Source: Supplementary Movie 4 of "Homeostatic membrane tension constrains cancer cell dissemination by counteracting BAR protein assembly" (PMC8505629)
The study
The authors examine how plasma membrane tension, and the attachment of the membrane to the underlying actin cortex by ERM proteins such as ezrin, relate to the behaviour of epithelial and cancer cells. They use optical tweezers, genetic manipulation, imaging in 2D and 3D, and mouse experiments.

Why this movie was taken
It compares two lines of MDA-MB-231 human metastatic breast cancer cells embedded in a 3D type-I collagen matrix. Left panel: cells expressing ezrin. Right panel: cells expressing MA-ezrin, an ezrin carrying a membrane-targeting sequence from Lyn and the activating phosphomimetic mutation T567E, designed to act along the whole plasma membrane and strengthen its attachment to the cortex. Imaging is phase contrast (×20 objective, 37 °C), with no fluorescent marker; cells lie at different depths, so some are out of focus. One frame every 6 min, played at 10 frames per second; the printed clock (hours:minutes) runs from 00:00 to 14:54. Scale bar 20 µm.

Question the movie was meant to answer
What shapes and movements do the cells in each panel show over time in 3D collagen, and do the two panels differ?

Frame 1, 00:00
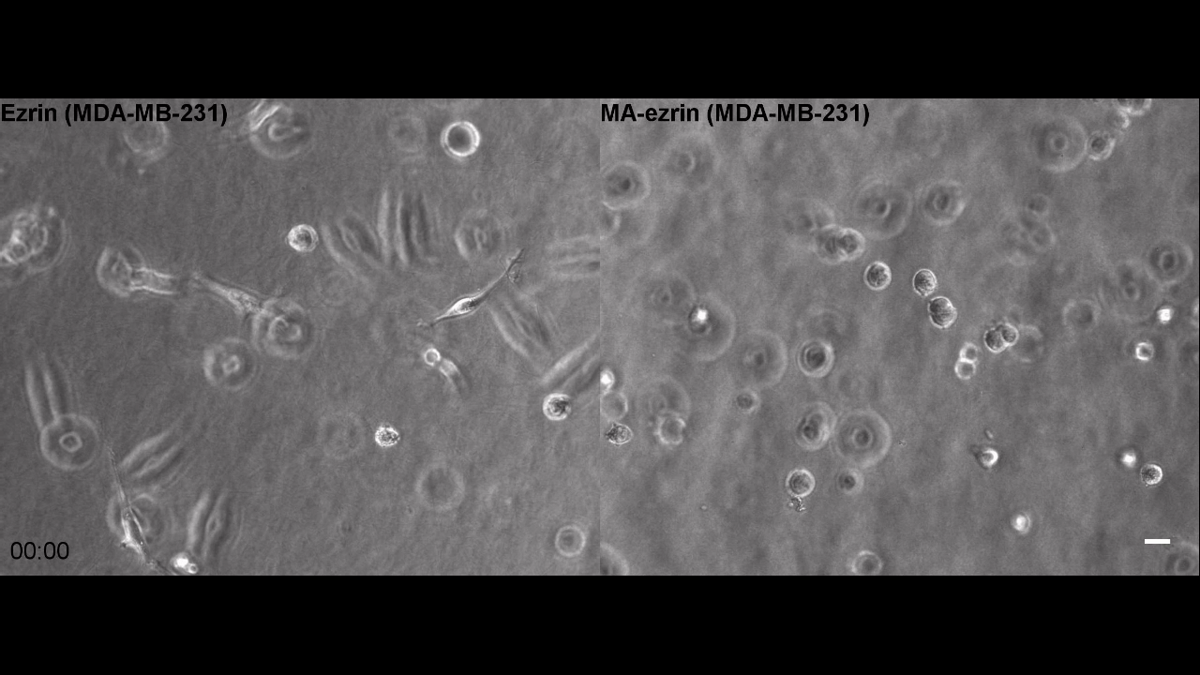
MDA-MB-231 cells are mesenchymal-like breast cancer cells that, in fibrillar collagen I, typically invade by elongating. Rac- and Arp2/3-driven actin pushes out a leading protrusion, integrins grip the fibres, actomyosin pulls the rear along, and membrane-type proteases can widen tight pores. To protrude, actin must push the membrane outward against its tension and its tethers to the cortex. Ezrin is one such tether: once phosphorylated at T567 it opens, binding PIP2 and membrane proteins at one end and F-actin at the other. Ordinary ezrin can cycle off and leave locally weakened sites, whereas MA-ezrin is built to stay active all along the membrane. The experiment asks whether that uniform attachment restrains shape change and migration.

The two populations already differ at the start. Several ezrin cells are polarised, including a spindle with thin processes at both ends, and defocused paired streaks are probably elongated cells at other depths; other ezrin cells are still round. MA-ezrin cells are almost all round, single or in small contacting groups, without evident long protrusions, and their defocused neighbours give circular halos. Roundness alone cannot separate blocked protrusion from slow spreading after embedding, division or poor health, and one frame says nothing about movement.

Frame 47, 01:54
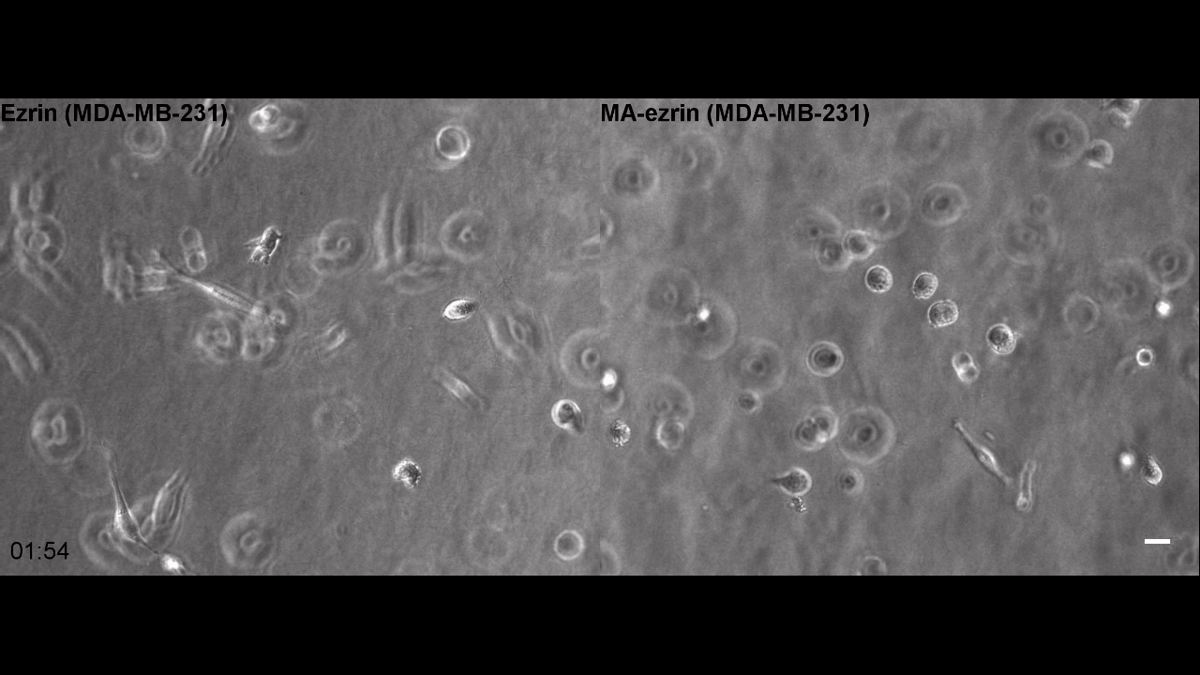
The ezrin cells keep remodelling their shape and position, showing that they can repeatedly break the cortex's symmetry. One round cell pushes out a single bud within about half an hour, takes it back, turns lobed and ends with several short protrusions. A small granular cell, studded with tiny rounded bumps that are probably blebs where membrane lifts off the cortex, alternates between compact and pointed forms while travelling roughly 30 µm. The central spindle holds its length until at least 01:30, then shortens into a bright, compact body by 01:54. Its processes have probably lost adhesion and been pulled in by actomyosin; rounding before division is possible, but no division is seen.

Most MA-ezrin cells remain round and nearly in place, consistent with strong membrane attachment limiting protrusion. Two rounded outlines resolve into touching pairs by about 00:24, and one packs almost into a single outline again by 01:54, so neighbours shift over each other in depth. The restraint is not absolute: one compact cell gradually becomes a spindle about 60 µm long, a neighbour elongates, and another grows a tapered process. These cells may carry less MA-ezrin, or simply be spreading late; without a fluorescent marker, expression cannot be compared.

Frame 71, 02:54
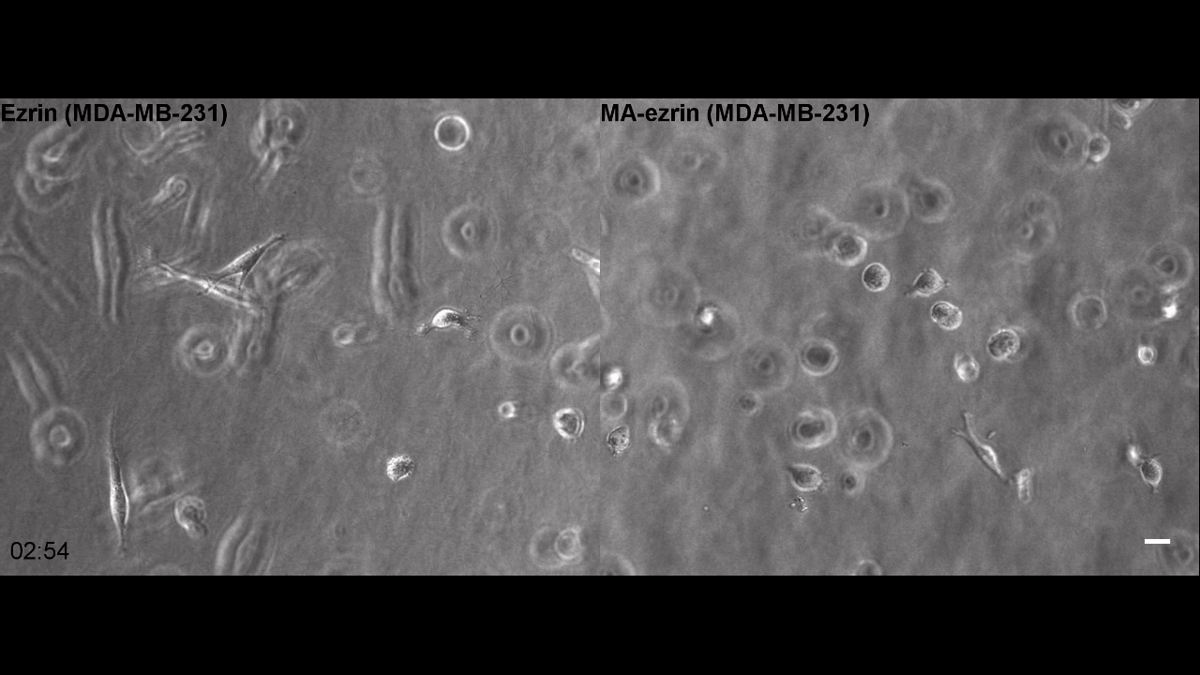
Ezrin cells are completing cycles of retraction and re-extension. The many-pronged ezrin cell withdraws its protrusions into a smooth oval within 6 min, sends out processes at both ends by 02:12, and stretches to roughly 75 µm by 02:54. Actin polymerisation and fresh collagen adhesion along one axis probably drive this, with locally weak membrane attachment allowing it. The compacted former spindle re-protrudes from about 02:12, first with a branched process on one side, then on both; its recovery without dividing makes the earlier mitotic-rounding idea unlikely. Near the lower edge, another ezrin cell settles into a long, slender spindle. Not every ezrin cell responds: one stays smooth and round.

Most MA-ezrin cells remain rounded and nearly stationary. Exceptions still remodel: the tapered cell loses its process by 02:12 and regrows a shorter one, a round cell forms short points from about 02:42, and the spindle branches at one end with little net travel. Restraint therefore appears partial, although adhesion or viability could contribute.

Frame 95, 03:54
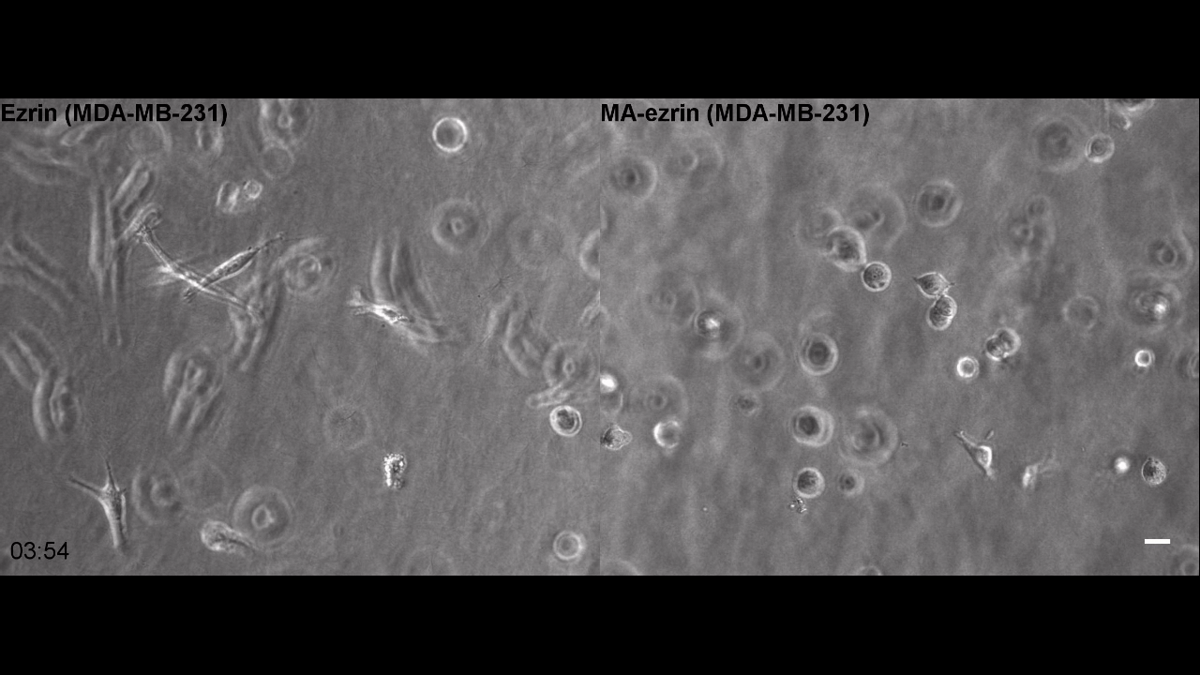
Ezrin cells are turning shape change into displacement. The bright cell that had regrown processes on both sides retracts one, reaches out the other way, passes through a lobed form at 03:12 and is compact by 03:24. It then sends a new process in the same direction from 03:30 and by 03:54 is elongated, about 50 µm from its start. This fits repeated protrusion, adhesion and actomyosin contraction, the narrowed form perhaps reflecting a squeeze between fibres. The slender lower spindle grows a side branch from about 03:30 and ends forked, probably testing new fibre contacts. The upper spindle loses its extra prong by 03:00 and then holds its length, so elongation can also be stable.

MA-ezrin's exceptions mostly revert: the 60 µm spindle draws in one end from about 03:00 and is a compact body with short points, under 40 µm long, by 03:24; the tapered cell rounds by about 03:24, and a cell pointed at both ends shortens by 03:54. These cells can start protrusions but rarely sustain or travel with them, as uniform membrane attachment would predict, although weak adhesion could do the same.

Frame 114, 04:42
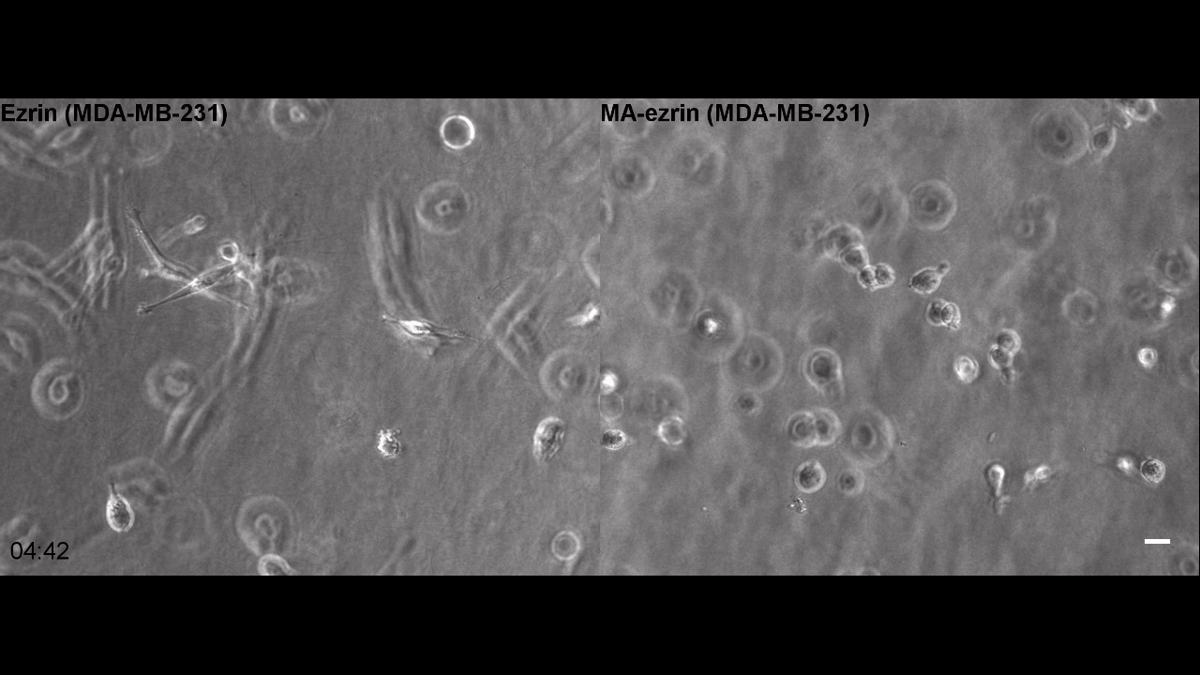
The ezrin cells show the full migration cycle. The upper spindle glides along its own axis by roughly 35 µm at nearly constant length, which requires its rear to release as fast as its front extends; its leading tip widens into a small fork by 04:18, probably probing fibres, then narrows. The forked lower cell resorbs its branches by 04:06, becomes a bipolar spindle by 04:18, and contracts to an oval by 04:42. A round cell near the panel boundary turns irregular from about 04:24, so roundness in this line can be temporary.

MA-ezrin cells still travel little. The former spindle withdraws its process by 04:06, then grows a short one in the opposite direction. One smooth round cell becomes two smaller, rough bodies between 04:00 and 04:06, probably by division; if so, some round cells were mitotic, and poor viability becomes a weaker general explanation for the limited spreading. A second outline looks double by 04:18, but it was already a touching pair between 00:24 and about 02:42, so its two cells have probably just turned back side by side after lying one above the other.

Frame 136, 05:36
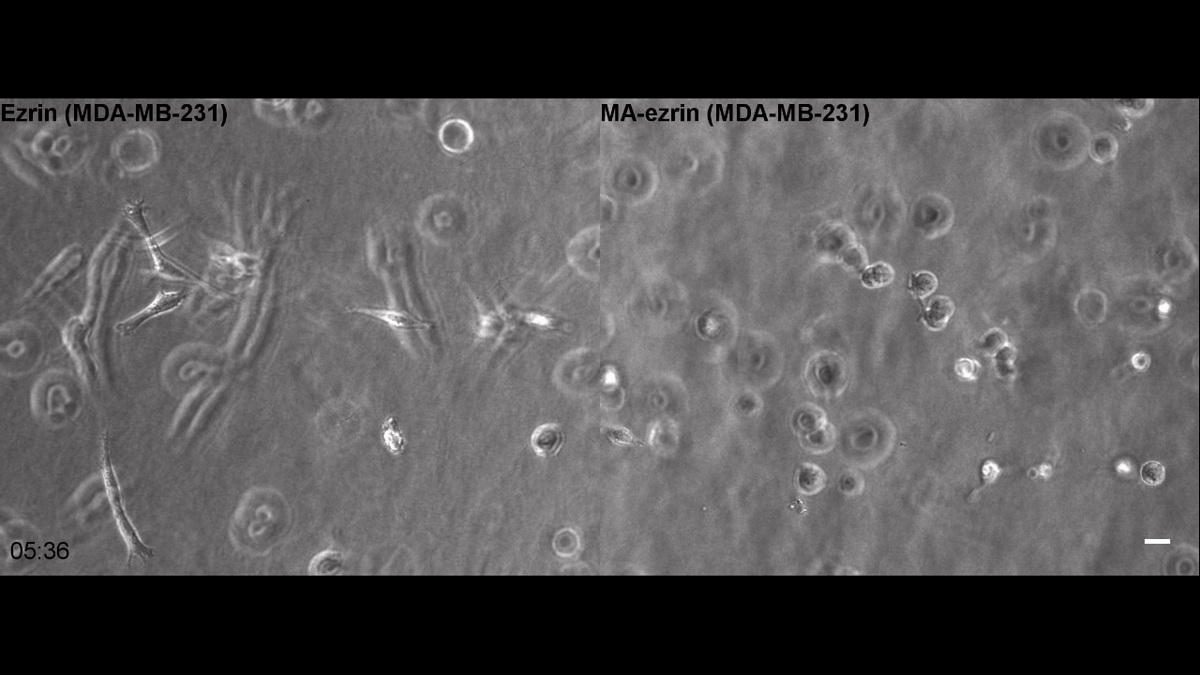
The ezrin cells keep coupling long protrusions to rear retraction. The lower oval cell becomes lobed and pinched by 05:00, extends at both ends from 05:18, and is a spindle of roughly 110 µm by 05:36, with a ragged, widened end probably gripping fibres. It re-forms one continuous body, so the pinch was probably a squeeze or lobe, not division. The upper spindle's front advances about 20 µm, then its trailing end pulls in quickly after 05:24, leaving a shorter cell clear of its neighbour. Such an abrupt recoil suggests adhesions released under actomyosin tension. The central cell stretches to over 100 µm by 05:18, then shortens again.

MA-ezrin cells hold position and stay mostly round. One lengthens its tail to about 40 µm by 05:06, but compacts by 05:18; a cell near the panel boundary becomes modestly spindle-shaped. Protrusion is thus possible but rarely yields travel. The doublet that formed at 04:06 now packs into one rounded outline, as touching daughters turning in depth would, while remaining in the same place.

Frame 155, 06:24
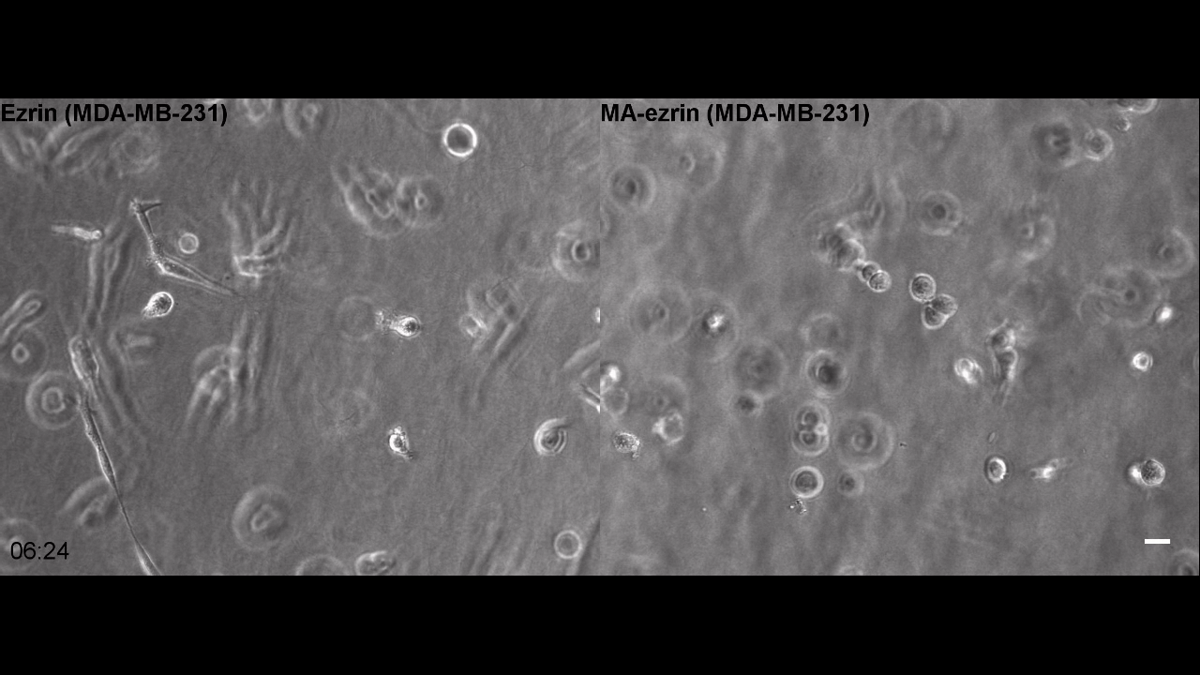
The ezrin cells run several migration phases at once, lengthening, gliding and recoiling on different timescales. The lower spindle extends gradually at both ends and thins, exceeding 140 µm as its far tip leaves the field; its near tip reaches a neighbour sliding toward it, perhaps along shared fibres. Another cell passes the forked spindle at a different depth and travels about 50 µm, so some apparent branches there may have been overlap. Shortening is quicker: a defocused spindle collapses into a lobed body between 05:48 and 06:00, and the cell beside the forked spindle rounds up after 06:12, probably by adhesion release under actomyosin tension, though mitotic rounding remains possible for the latter.

MA-ezrin cells still protrude without travelling. The tapered cell regrows a tail that lasts until 06:12 but is gone by 06:18, leaving a smooth, bright oval at 06:24; failed adhesion, restraint by the membrane or rounding before mitosis could each look like this. The cell near the panel boundary rounds, and one close pair becomes irregular and elongated. Membrane attachment may therefore limit the persistence of protrusions more than their initiation, but not every retraction need reflect it.

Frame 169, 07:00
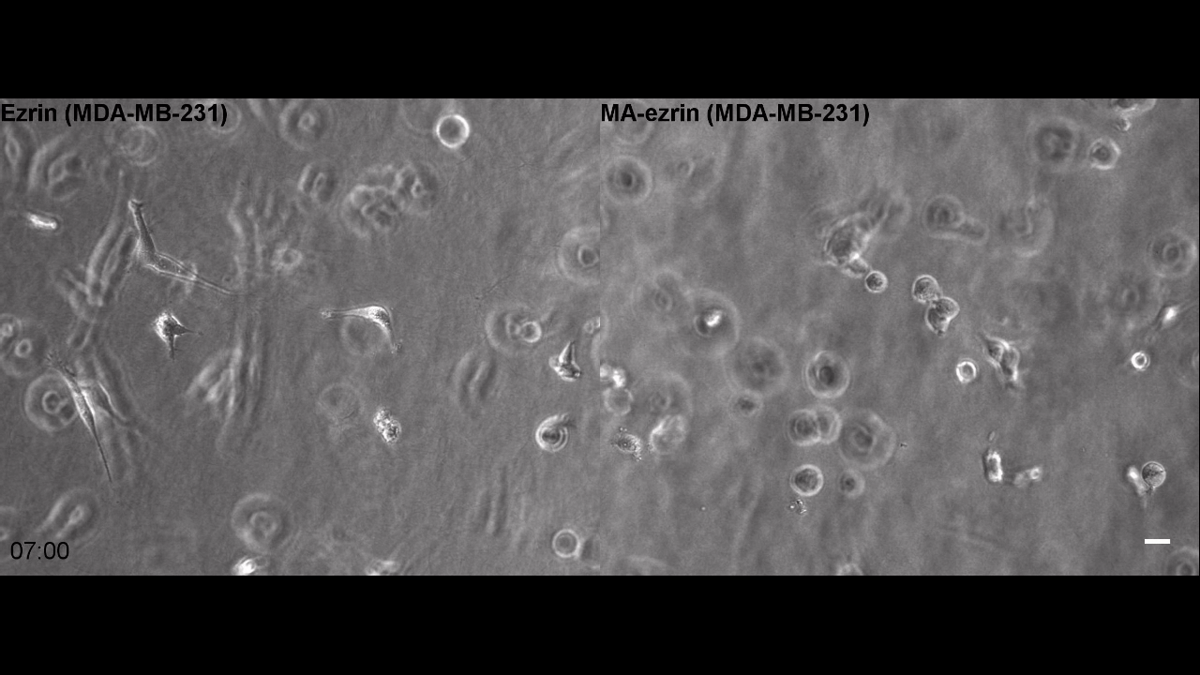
Ezrin cells keep rebuilding protrusions soon after losing them. The cell that rounded beside the forked spindle sprouts fine points by 06:30, sends out a foot-like process by 06:42, and is a many-pronged star by 06:54, without dividing; its earlier rounding was therefore more likely contractile than mitotic. Several actin-rich protrusions are probably competing before one axis wins. The central cell stretches into a bent body roughly 65 µm long. The lower spindle's long far process thins to a thread at 06:36 and is gone by 06:42, a recoil of at least 75 µm, consistent with adhesion failure under actomyosin tension, while the forked spindle barely shifts.

MA-ezrin cells mostly remain in place, but the exceptions are active: the irregular pair becomes angular and pointed by 06:42, and a small cell at the far edge grows tapered ends. The cell that had lost its tail stays a smooth, bright sphere until 06:54, then abruptly elongates with rough ends at 07:00. This looks like mitotic rounding giving way to cell splitting, so its tail was probably drawn in to divide rather than because attachment made it unstable.

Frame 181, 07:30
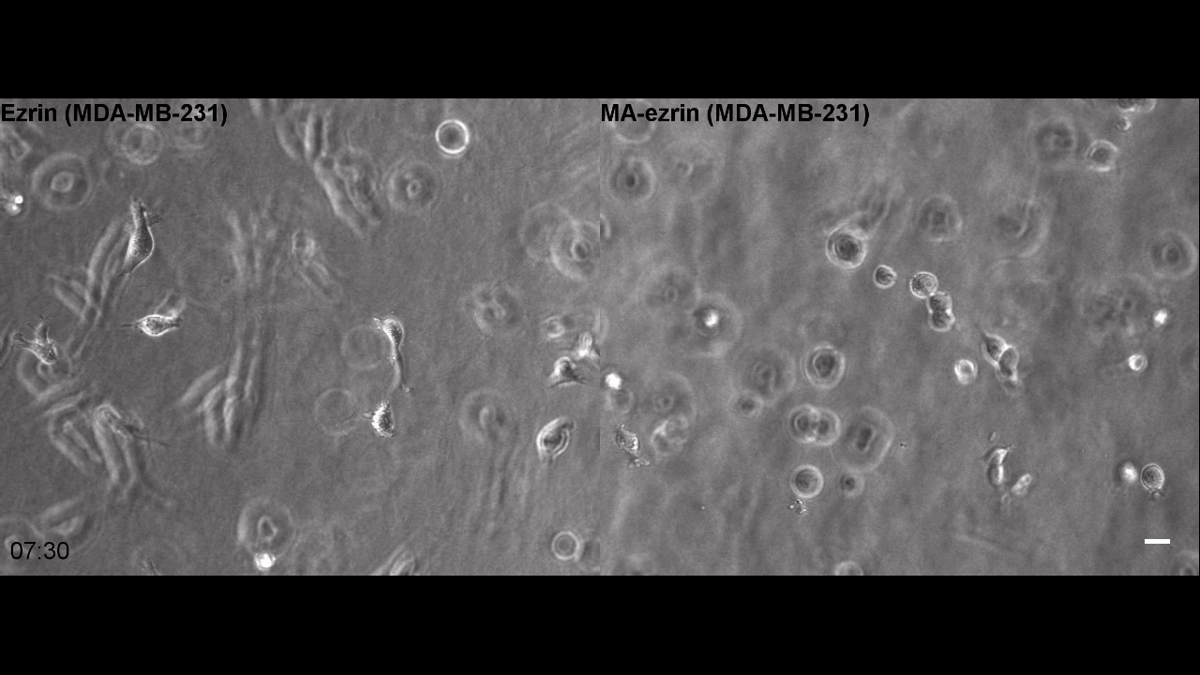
Ezrin cells are converting stored elongation into rear retraction, and one is migrating quickly. The bent spindle above the many-pronged cell loses its long process within 6 min, halving from about 110 µm to a pear shape. It keeps fine, finger-like points at its opposite end, suggesting that fibre grip fails on one side while actomyosin pulls. The slender spindle below moves front-first: its rear end rounds by 07:18 and is drawn up roughly 100 µm by 07:30, while its forked front advances less, so the cell shortens as its body travels about 50 µm. The many-pronged cell becomes bipolar by 07:12, rounds by 07:18–07:24 and re-extends by 07:30, changing axis with little net travel. The central cell extends to within about 15 µm of a granular neighbour by 07:30.

One MA-ezrin cell divides: the sphere that elongated at 07:00 is two touching, equal bodies by 07:06, and the upper daughter is already pointed by 07:18–07:24. Strong membrane attachment therefore neither blocks cytokinesis nor stops a daughter protruding within about 20 min. The tapered far-edge cell compacts by 07:24, while the angular pair stays elongated. Travel remains small, whether from attachment or poor adhesion.

